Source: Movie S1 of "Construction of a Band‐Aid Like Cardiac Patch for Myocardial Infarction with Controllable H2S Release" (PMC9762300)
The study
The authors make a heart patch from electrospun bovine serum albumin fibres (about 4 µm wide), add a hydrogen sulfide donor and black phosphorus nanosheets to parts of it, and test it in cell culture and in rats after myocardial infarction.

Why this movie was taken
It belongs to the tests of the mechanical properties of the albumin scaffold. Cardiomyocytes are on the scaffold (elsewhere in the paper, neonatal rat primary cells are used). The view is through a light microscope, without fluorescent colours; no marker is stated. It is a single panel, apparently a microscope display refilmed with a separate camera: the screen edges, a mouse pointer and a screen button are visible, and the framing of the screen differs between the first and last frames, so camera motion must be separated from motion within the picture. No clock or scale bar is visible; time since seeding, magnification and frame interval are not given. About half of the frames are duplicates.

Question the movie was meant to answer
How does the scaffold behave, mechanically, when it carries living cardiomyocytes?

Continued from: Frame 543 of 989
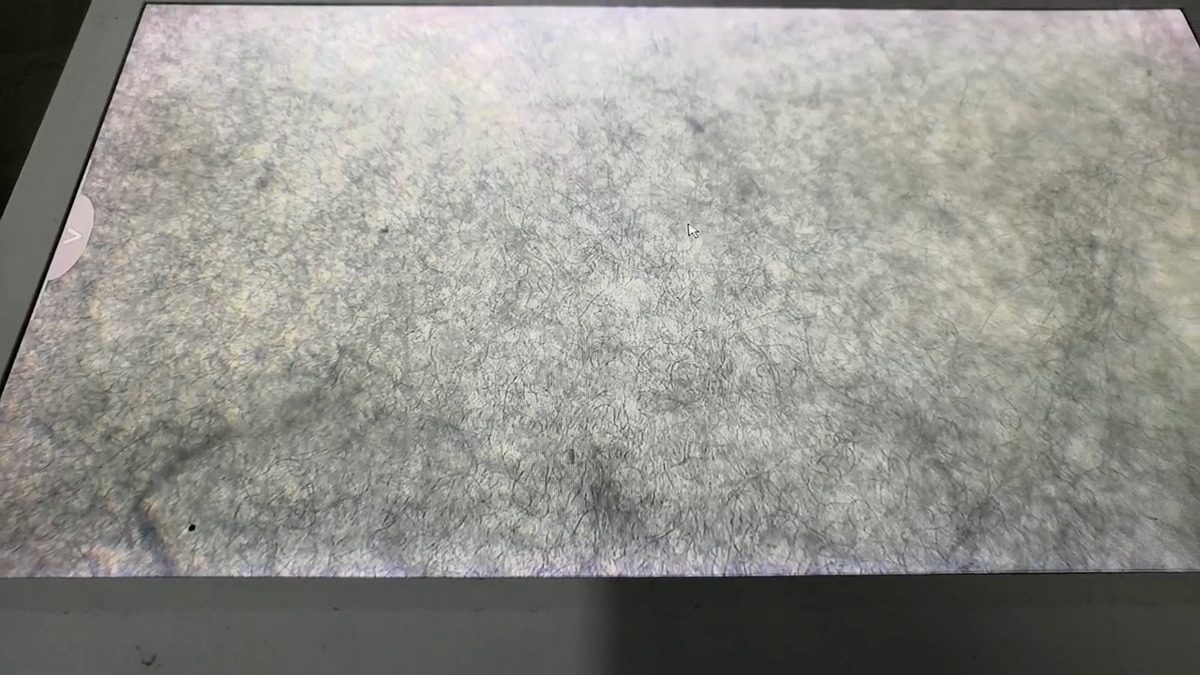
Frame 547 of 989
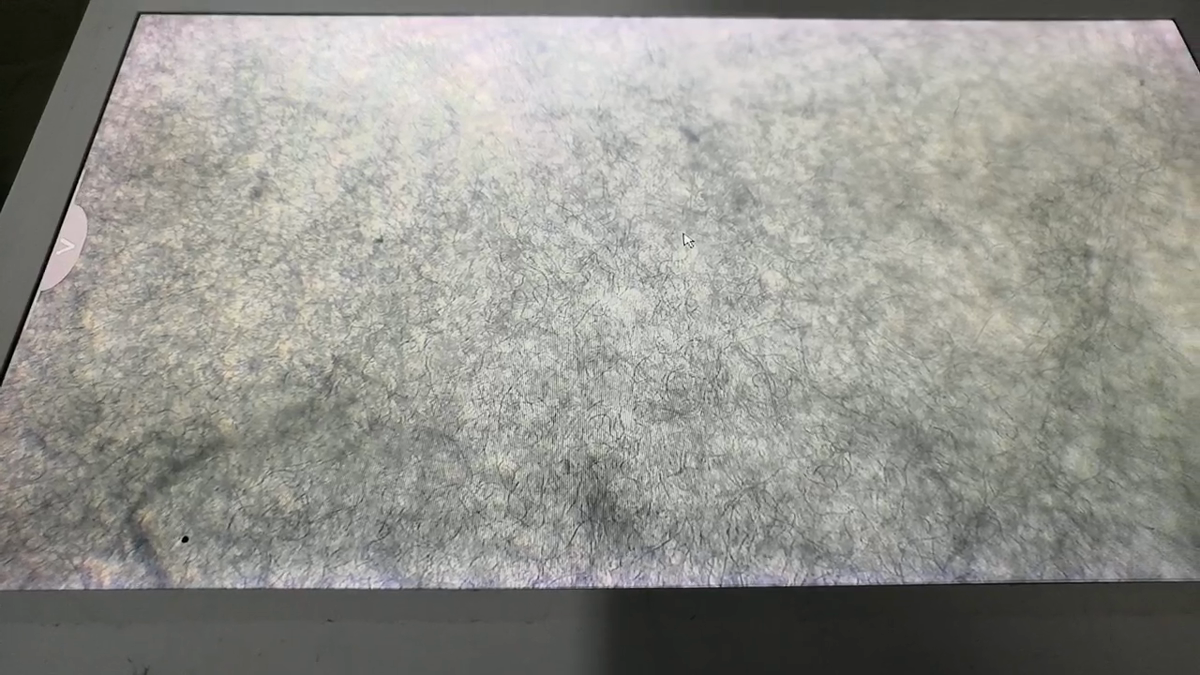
The mat does not move over these four frames, so the cells are still between beats. The darker look of the thick lower patch appears with the refilming stripes and without any shift of its neighbours, and the small offset of the fold is not shared by the mesh. Neither reports a pull.

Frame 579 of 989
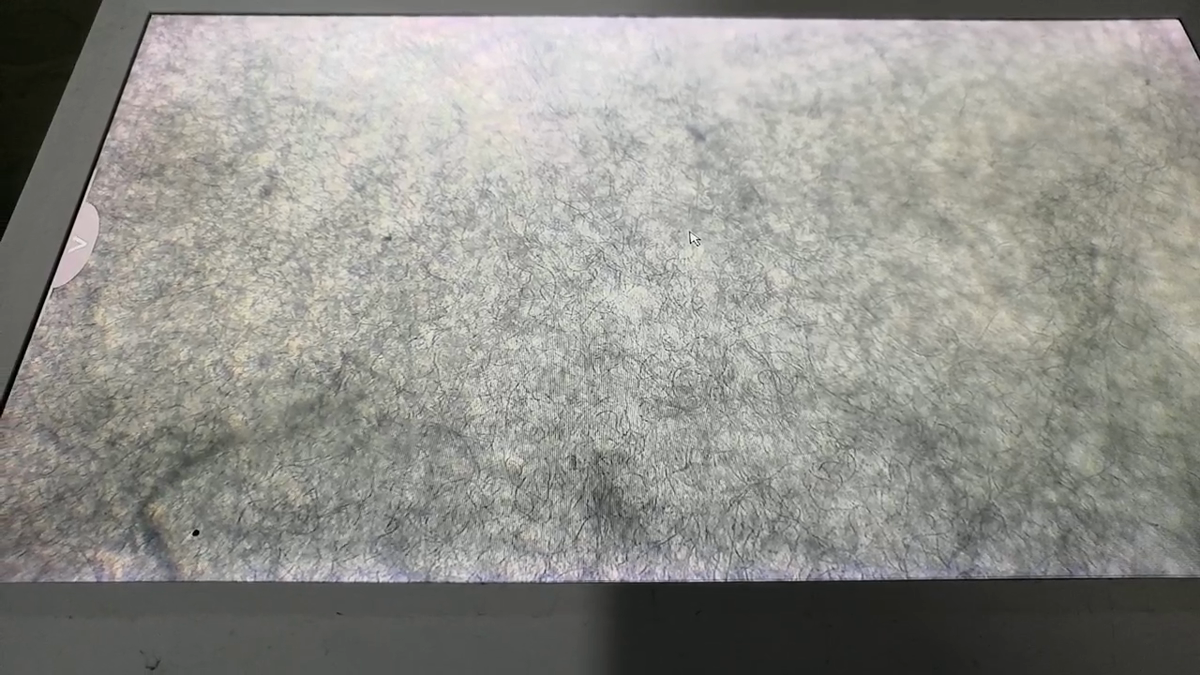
The pause reaches about 184 frames, some ten times the length of one twitch, and the mat is still at rest at frame 579. Fibres around the dark knot near the screen button keep their spacing from the button, as the fold and central loops do from their own fixed marks, so no part of the visible mat is being pulled separately.

Coupled cells would be expected to fall silent together like this: if excitation does not start, or does not spread into this area, the whole sheet stays slack at once. Overdrive suppression after the preceding beats, or conduction block between the pacemaking site and this region, could each do it; the fibres cannot tell which. The rest position is unchanged, so the long silence has not let the mat drift or lengthen appreciably.

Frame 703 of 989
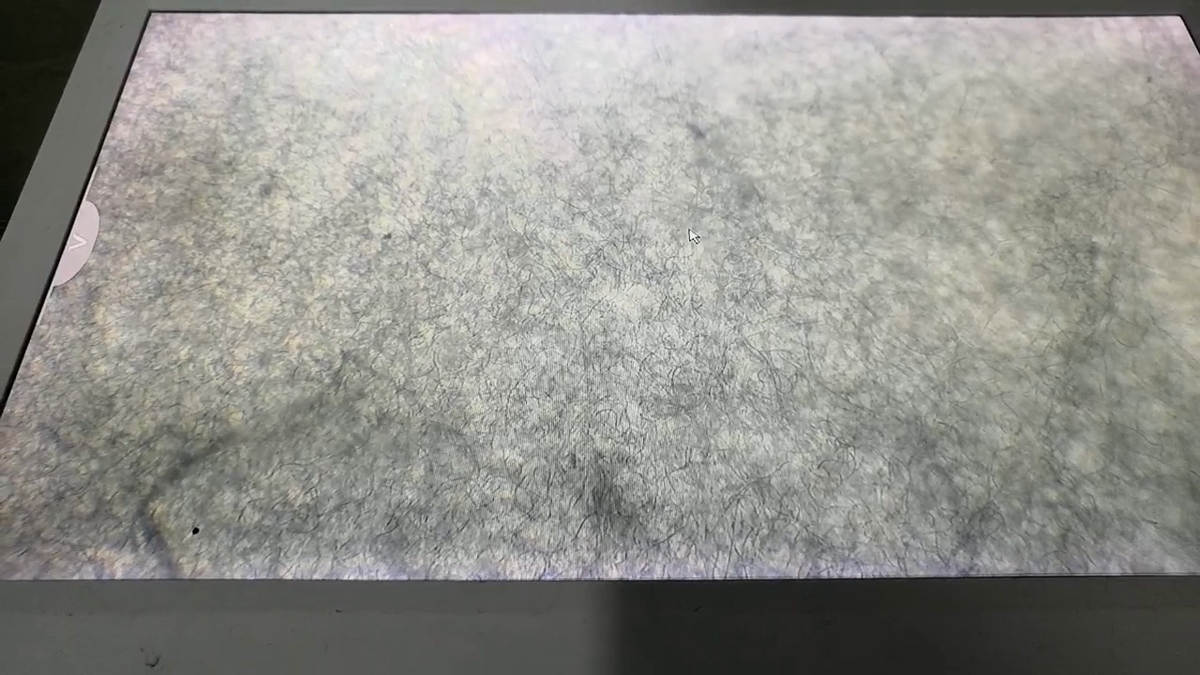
The cardiomyocytes resume beating, and the mat answers with three twitches. It is pulled from about frame 591 to 611, again from about 620 to 639, and a third time from about 685; at 703 it is within roughly a tenth of its rest position. The long pause measured about 216 frames from onset to onset, and the next intervals are about 30 and 66.

The beat that follows after only 30 frames moves the mat about a fifth to a quarter less, and the stroke grows again after the longer rest. The earlier early beat did the same, which strengthens the idea that calcium release recovers incompletely in a short interval.

The stroke is about half a percent of the display height on the fold's side and clearly smaller on the opposite side, with a slight rotation. The sheet thus swings more than it shrinks, so much of the force probably comes from cells or attachments outside this view. Neonatal rat cardiomyocytes on other electrospun protein fibres also form layers that contract together (PMC4370870).

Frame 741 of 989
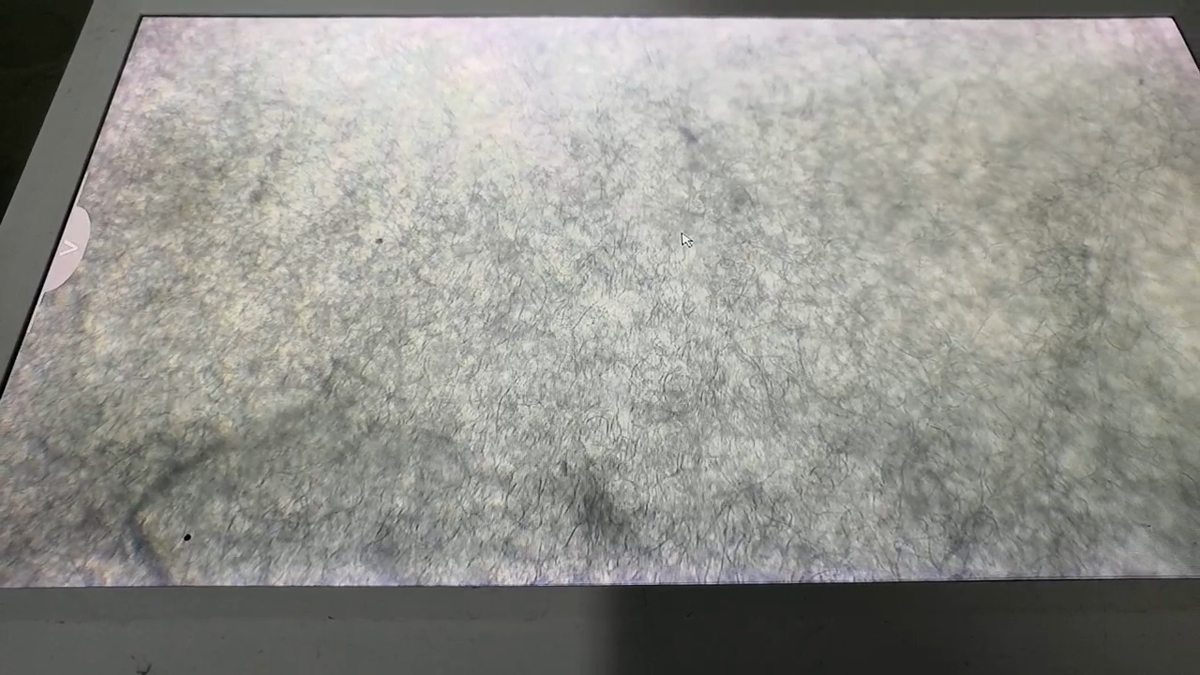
A new beat is starting as the interval ends. The last trace of the previous pull disappears by about frame 705, the mat rests until about 737, and by 741 it has moved some two thirds of its usual stroke. The onset comes about 55 frames after the last one, within the range of the steadier earlier intervals.

Fold, central loops and the fibres near the pointer move together, so the pull is not confined to the fold. The fibres smear while the speck and screen button stay crisp, which is what a mat moving under fixed marks should produce: this frame lies on the fast rising phase, when cross-bridges are attaching most rapidly. Repeated pulls along the same path from the same rest position make a chance knock to the dish an unlikely explanation.

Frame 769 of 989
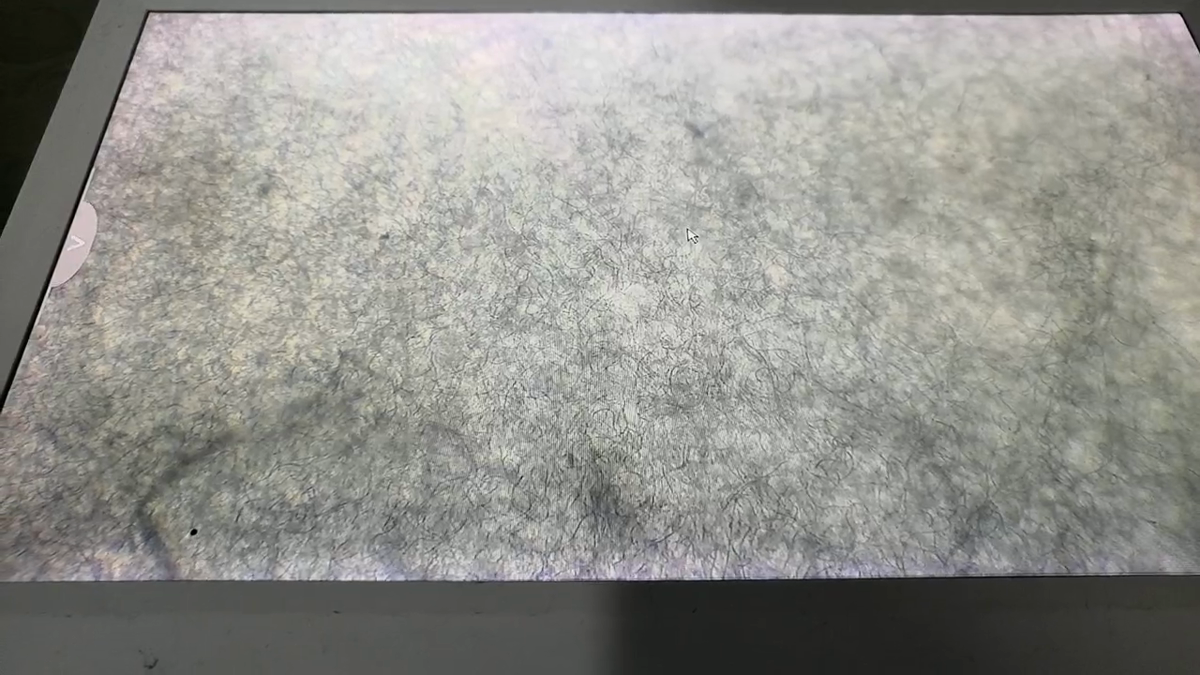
The mat completes its contraction and relaxes. The pull reaches full stroke at about frames 743 to 751, falls quickly from 753, and is gone by about 761; through 769 the fold, loops and pale spot lie where they lay before the beat. From onset to return the twitch takes about twenty frames, the same as those before it. At 30 frames per second that would be about two thirds of a second and at 60 about one third, but the true frame interval is not given.

The central loops look streaky at first because they are moving, and become distinct as they slow, so no shift in depth is needed to explain the change, though some could accompany it.

The plateau probably reflects the period when cytosolic calcium stays high enough to keep cross-bridges cycling. Once calcium is taken back up, the albumin mesh and its attachments restore the starting position without visible overshoot, which indicates a damped, elastic response.

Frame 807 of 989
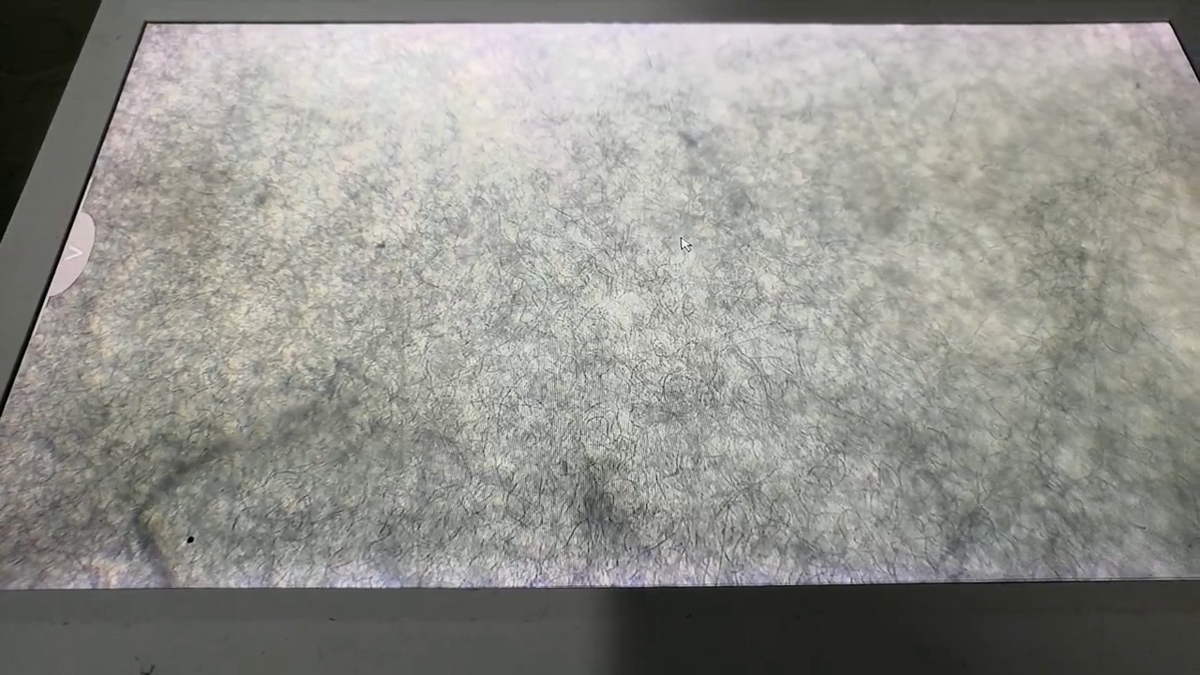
The cardiomyocytes beat again within this interval. The mat is pulled from about frame 779, is near full stroke at 788 and is back at rest by about 797. The onset follows the previous one by about 39 frames, so this beat comes somewhat early, yet its stroke is almost as large as the one before.

The streaking of the central loops at 782 is the rising phase of this twitch; the fold moves at the same time, and by 788 the loops are distinct again because the mat is held nearly still at its displaced position. An interval of 39 frames thus appears to give calcium release enough time for near-complete recovery, whereas the beats that followed after about 30 frames were clearly weaker.

By 807 the fibres are at rest; the slight softness of the fold comes without displacement and is optical.

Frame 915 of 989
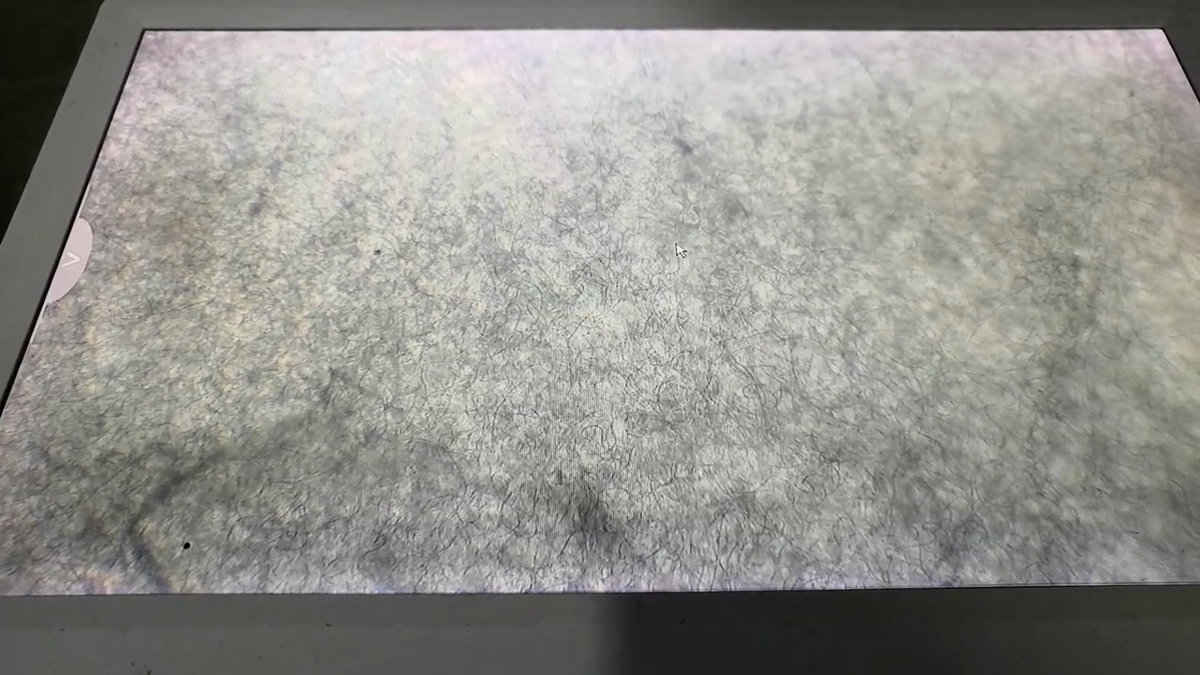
After a second pause the mat is pulled again. It rests from about frame 797 to 905, then moves from 907 and is at full stroke at 915. Onset to onset this is about 128 frames, roughly twice the commoner spacing of 54 to 66, as if one beat had been skipped; a failed start or blocked conduction could cause that, but neither is visible.

The rounder fold and the streaked pale spot are the same whole-mat displacement seen in earlier beats, along the same path. The stroke after this longer rest is no larger than usual, so recovery of calcium release is probably complete well before 100 frames, and longer waiting adds little. The unchanged path from beat to beat also suggests that the attachments between cells, fibres and their surroundings have not slipped appreciably.

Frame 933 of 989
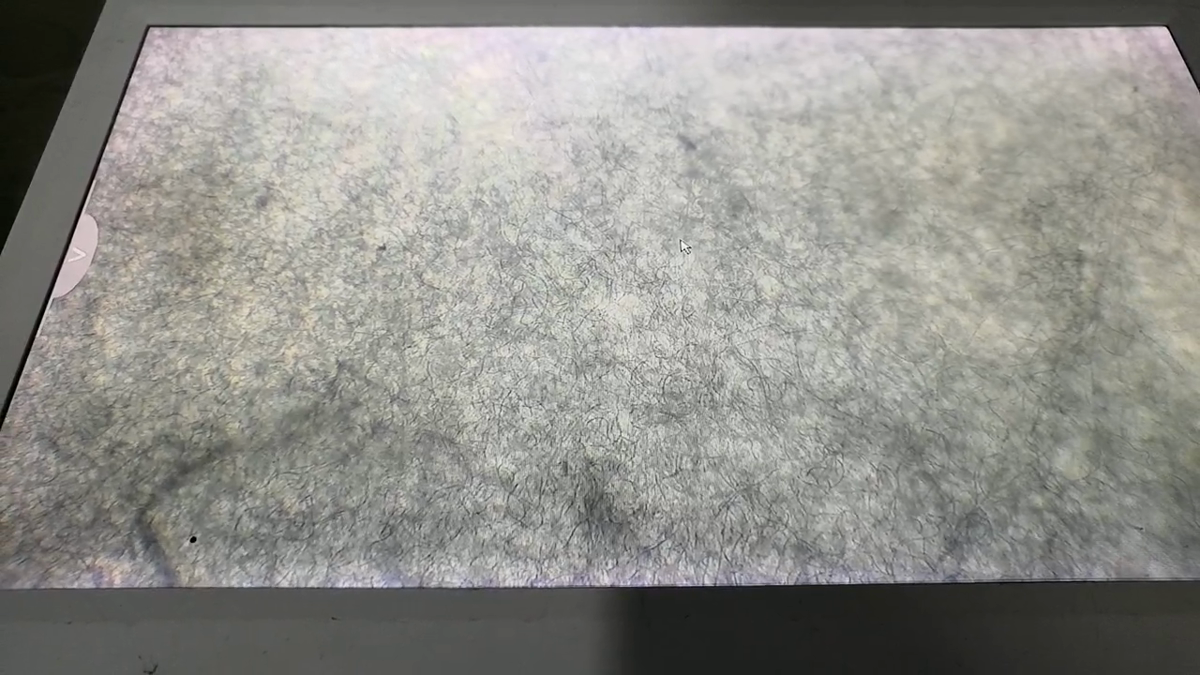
The mat relaxes from the beat at frame 915. It stays near full stroke until about 917, passes half way at about 922 and is back at rest by about 927 to 929, where it remains to 933. Fold, central loops and fibres near the pointer return together, and the pale spot becomes distinct again as the movement stops.

The fall takes about eight frames, as in the earlier beats, so calcium removal and cross-bridge release have not slowed noticeably over the recording. The mat follows without an obvious residual offset, which suggests that any slow viscous part of its response is small compared with its elastic return. Repeating this many times with the same shape is the behaviour wanted of a patch that must move with heart muscle, although the load here is only that of the cells.

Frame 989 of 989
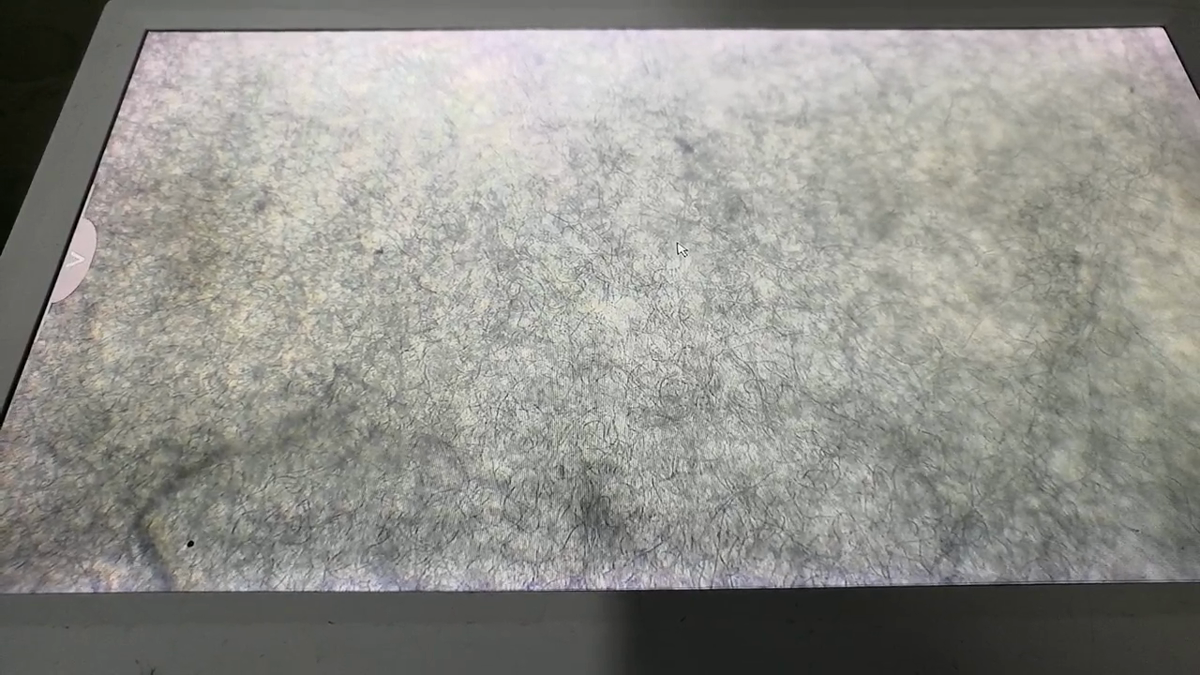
The cardiomyocytes beat once more and the movie ends in diastole. The mat is pulled from about frame 960, held, and back at rest by about 979; onset to onset this is about 53 frames. The smear at 961 is the rising phase of this twitch, and by 970 the fibres are distinct because the mat is held at its displaced position. The faint softening of the fold in the last frame is not accompanied by displacement.

In total the mat completes thirteen twitches after the one already under way at frame 1. They share direction, duration and nearly the same stroke, but their onsets are spaced from about 30 to 216 frames, so the beating is synchronous across this view and irregular in time. At the end the mat is intact, and its rest position has moved by no more than about a quarter of one stroke.

It therefore deforms with the cells and recovers elastically. Stopping myosin with blebbistatin would show directly that the cells, and no other source of movement, do the pulling.

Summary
The system is a mesh of curved, crossing albumin fibres carrying cardiomyocytes, and it beats. Individual cells cannot be identified, but the mat repeatedly slides against marks fixed to the display (pointer, dark speck, central dot), while camera drift carries mat and marks together. The mat is already displaced at frame 1 and returns by about 13. Thirteen complete twitches follow, starting at about frames 61, 159, 191, 255, 321, 375, 591, 620, 685, 740, 779, 907 and 960. Each lasts about twenty frames: a rise of about six, a plateau of about ten and a slightly slower fall. All go along the same path, toward the margin beside the fold, and all end at the rest position.

The rhythm is irregular. Commoner intervals are 54 to 66 frames, with early beats after about 30 and pauses of up to 216. The two beats that follow after about 30 frames move the mat clearly less. From start to end the mat shows no tearing or gathering, and its rest position changes by no more than about a quarter of one stroke.

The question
The movie answers the question qualitatively: the scaffold is soft enough to be moved by its cells and elastic enough to return every time, as the authors' legend says in describing the scaffold as shaking under the pull of beating cardiomyocytes. The stroke is about half a percent of the display height on the fold's side and smaller on the opposite side. Repetition, the held plateau, simultaneous movement of the tracked regions and strokes that shrink after short intervals favour cells over knocks to the dish or refocusing. No cell-free or myosin-blocked control is shown, so the cause is inferred. Without force, scale or a known frame interval, stiffness, strain and beat rate in real units cannot be given.

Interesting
First, the beats are synchronous but irregular. The fold's side, the centre and the area near the pointer reach half stroke within about a frame of each other, so excitation crosses this view quickly, while intervals vary about sevenfold. Neonatal or fetal murine ventricular cultures also beat irregularly with long pauses and shifting origins (PMC9541716). Confidence is high for the timing, low for the cause. Optical mapping of voltage or calcium on the mat would locate the pacemaking sites.

Second, early beats are weaker. Beats after about 30 frames have strokes about a fifth to a quarter smaller than the beat before, and one after 39 frames is nearly normal. Incomplete recovery of calcium release would do this. Confidence is moderate, with only two cases. Paced pairs at set intervals with a calcium indicator would test it.

Third, the mat swings more than it shrinks. Displacement falls across the mat away from the fold, with slight rotation and little internal strain, so much of the pull probably comes from cells or attachments outside this view. Confidence is high for the gradient, moderate for the inference, because the oblique view had to be corrected from the screen outline. Direct recording of a wider field, with and without blebbistatin, would test it.

